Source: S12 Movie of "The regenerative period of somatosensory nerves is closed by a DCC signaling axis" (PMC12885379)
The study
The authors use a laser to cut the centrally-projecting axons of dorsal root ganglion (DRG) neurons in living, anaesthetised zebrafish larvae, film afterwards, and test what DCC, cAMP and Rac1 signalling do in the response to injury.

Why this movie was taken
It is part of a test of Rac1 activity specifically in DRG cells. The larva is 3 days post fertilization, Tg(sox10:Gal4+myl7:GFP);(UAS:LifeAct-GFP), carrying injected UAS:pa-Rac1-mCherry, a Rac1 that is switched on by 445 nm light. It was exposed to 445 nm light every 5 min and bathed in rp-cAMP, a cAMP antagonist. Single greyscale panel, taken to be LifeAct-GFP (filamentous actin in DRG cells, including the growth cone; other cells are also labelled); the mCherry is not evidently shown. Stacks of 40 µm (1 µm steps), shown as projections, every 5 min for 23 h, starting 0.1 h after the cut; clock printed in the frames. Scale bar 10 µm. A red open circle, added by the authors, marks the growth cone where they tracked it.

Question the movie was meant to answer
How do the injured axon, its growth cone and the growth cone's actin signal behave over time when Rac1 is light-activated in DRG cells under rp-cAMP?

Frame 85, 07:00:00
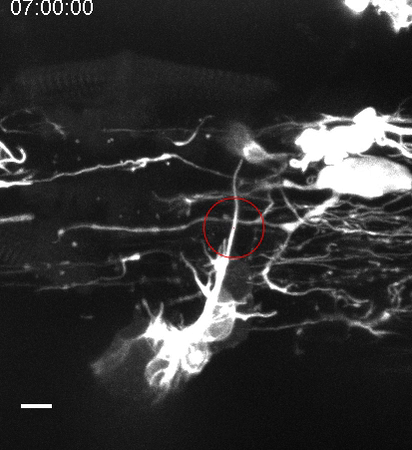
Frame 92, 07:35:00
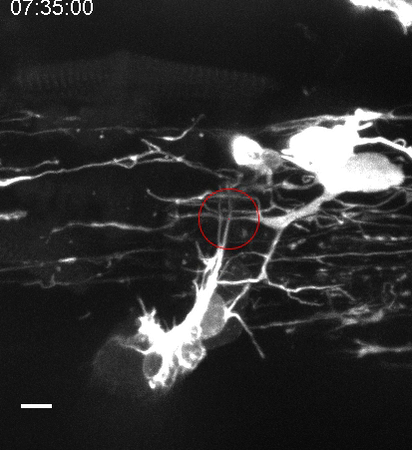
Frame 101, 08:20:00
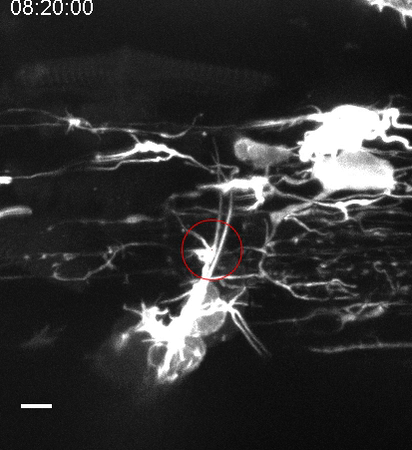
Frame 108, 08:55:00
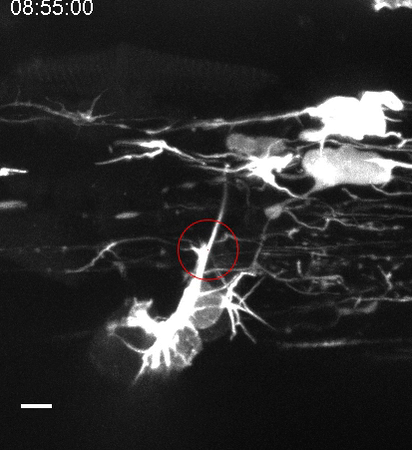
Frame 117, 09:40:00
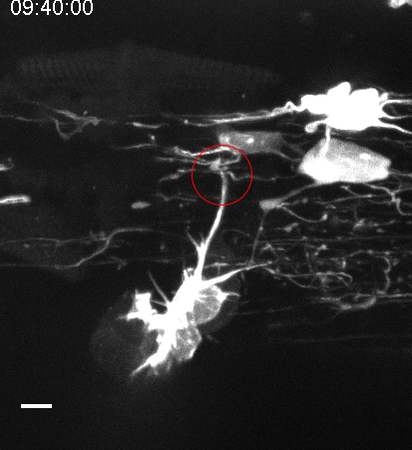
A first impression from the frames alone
Repeated actin flares in the cell at the axon tip coincide with distal actin loss in the axon. Seen: the cell at the tip alternates between a diffuse pale body and a strongly actin-bright state three times. In the first, a bright rim at 07:00-07:10 becomes a saturated body at 07:35-07:50 and is pale by 08:20. In the second, a bright ring at 11:10 becomes fully bright at 11:35-11:45 and is pale by 12:25. In the third, a bright cortex at 14:25 leads to contraction and departure by 15:05. Each time the axon loses ground or distal actin close in time: its lead dims at 07:25-07:40, its distal shaft fades at 11:20-12:00, and its thin tip is lost at 15:05-15:20. The axon's strand or shaft is bright again around 08:20-08:30 and 12:25, when the cell is pale. The notes treat these as separate episodes. Inference: the cell may contract, repel or engulf part of the tip, or a retracting tip may trigger the cell, or both may answer a shared signal. Sox10 also drives pa-Rac1 outside DRG neurons, so the light may be acting on this cell. Against a strict rule, the losses at 04:25-04:50 and 09:10-09:20 have no obvious flare, and the cell's identity across the three episodes is assumed.

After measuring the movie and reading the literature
Axon tip and neighbour cell alternate in actin
In one fish larva, two of three actin bursts in a pale cell lying at the tip of a regrowing sensory axon came as the axon dimmed, and a similar cell in a second larva alternated with the axon tip, but a third larva showed no link and chance or actin moving inside one cell is not excluded.

Two of the three flares coincide with loss of axon actin; the third does not, and the tests needed to show contact or cause cannot be run on these projections.

The cell at the tip of the regrowing axon does flare. It is pale until about 06:55, saturates by 07:45, pales, saturates again at 11:20-11:50, pales, and brightens a third time at 14:25 before rounding up and leaving. By eye it can be followed between episodes, although two abutting bodies in the second are not excluded.

In the first episode the axon's leading strand reaches the cell at frames 83-86, the cell brightens at 88-89, and the shaft falls from 183 to 40 by frame 92. In the second, the branched growth cone lies on the cell's left end for over an hour. Within one 5-min step it vanishes and an actin-bright rim appears in its place; the bright state then spreads to the far end. The shaft falls from 221 to 49 in four frames, more than 15 µm from the cell, stays visible as a faint strand, and returns as the cell pales. In the third, the shaft is bright throughout, and the thin tip goes only after the cell has left. The shaft also dims at frames 107-115 with no strong flare. Over the whole interval the correlation is weak: 9% or 45% of shifted traces do as well, depending on the statistic. It is strong only in windows chosen afterwards.

The best added evidence is S6, a larva given a Rac1 inhibitor with no photoactivatable construct listed. A similar pale cell beside the growth cone alternates with it: r = -0.54 over lags 0-3, below all 112 shifted traces, in both halves, while other tissue gives about +0.06. A stricter lag search leaves 8% of shifts as low, and only two of five onsets show a clear drop. In S3 a neighbour touching by processes flares without relation. Onset-triggered tests are negative in both movies. I claim no rule.

Inference: contact between a sox10-lineage cell, probably of the oligodendrocyte lineage, and the tip sometimes sets opposite actin states. Chance overlap remains a serious rival, as does actin moving within the neighbour itself, since bright material joins the circled tip and the cell in S6. Light-driven Rac1 is not needed.

The paper plots growth-cone actin alone and reports no neighbour flares in what I read. The laboratory has shown that oligodendrocyte-lineage cells contact this entry zone in development, and that regenerating axons retract after transient actin peaks there. Neither, in the passages read, links the two. A two-colour, single-plane repeat with ablation of the cell would decide it.

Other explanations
1. Two independently fluctuating actin cycles that coincide, about 0.3. FOR: axon dims repeatedly (f72-81, 91-101, 107-115, 137-145), only 2 of 3 match a flare, full-window test weak, onset tests negative. AGAINST: S6 in both halves of its record; tight timing in episodes 1-2.
2. Actin moving inside one cell, about 0.2: the circled tip in S6, or the crown at f119-134, is partly the neighbour's own process. FOR: in S6 bright material is continuous between circle and cell at f72-75 and f114-123; crown vanishes as rim appears at f134-135. AGAINST: in the main movie the dimming shaft runs from the DRG. Not tested for the S6 shaft.
3. Shared signal (calcium, movement, drug, light), about 0.1. AGAINST: other neuropil and DRG body in S6, and the neighbour cell in S12, do not follow.
4. Focus, bleaching or glare, below 0.05: changes are opposite in sign, local, reversible and reach 15 µm from the cell.
5. Mitotic rounding, for episode 3 only: possible from the round, cortex-bright shape; no division figure established.

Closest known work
NEAREST OPENED: PMC9207214 (passages). Same LifeAct line; oligodendrocyte-lineage cells contact the DREZ after pioneer axon entry (80% of the directed cluster; 100% of 6 movies). Same: probable cell type, place, probe. Differs: uninjured development; no cell flares or coupling to axon actin in the passages read.
PMC6996490 (opened, passages): regenerating DRG axons reach the DREZ, make actin peaks of about 26 min and retract. Same: axon behaviour. Differs: no neighbour-cell actin in the passages.
PMC4181976 (not opened, abstract): OPC processes retract on contact with motor exit point glia. Differs: glia-glia.
PMC5140269 (not opened, abstract): calcium-mediated actin reset, cell-wide and within minutes; no axon.
PMC7076157 (not opened, abstract): review of glia-growth cone interaction.
LEFT AS NEW: only the opposite actin states of a neighbour cell and a regrowing axon tip, in two axon-cell pairs.

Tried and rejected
Three-for-three coincidence: rejected, third flare has a bright shaft. Light on pa-Rac1 in the cell as a necessary cause: rejected by S6. Episodes 1 and 2 being separate cells: one pale oval body can be followed at f103-130, but the sharp left-right boundary in episode 2 leaves room for two abutting bodies; f144-174 followed by eye in sampled frames. Dimming as glare: rejected by distance. Global drift or bleaching: rejected by control regions. Onset-triggered average: negative in both movies (p 0.67, 0.18), kept as evidence against. S3: no relation, kept as evidence against.

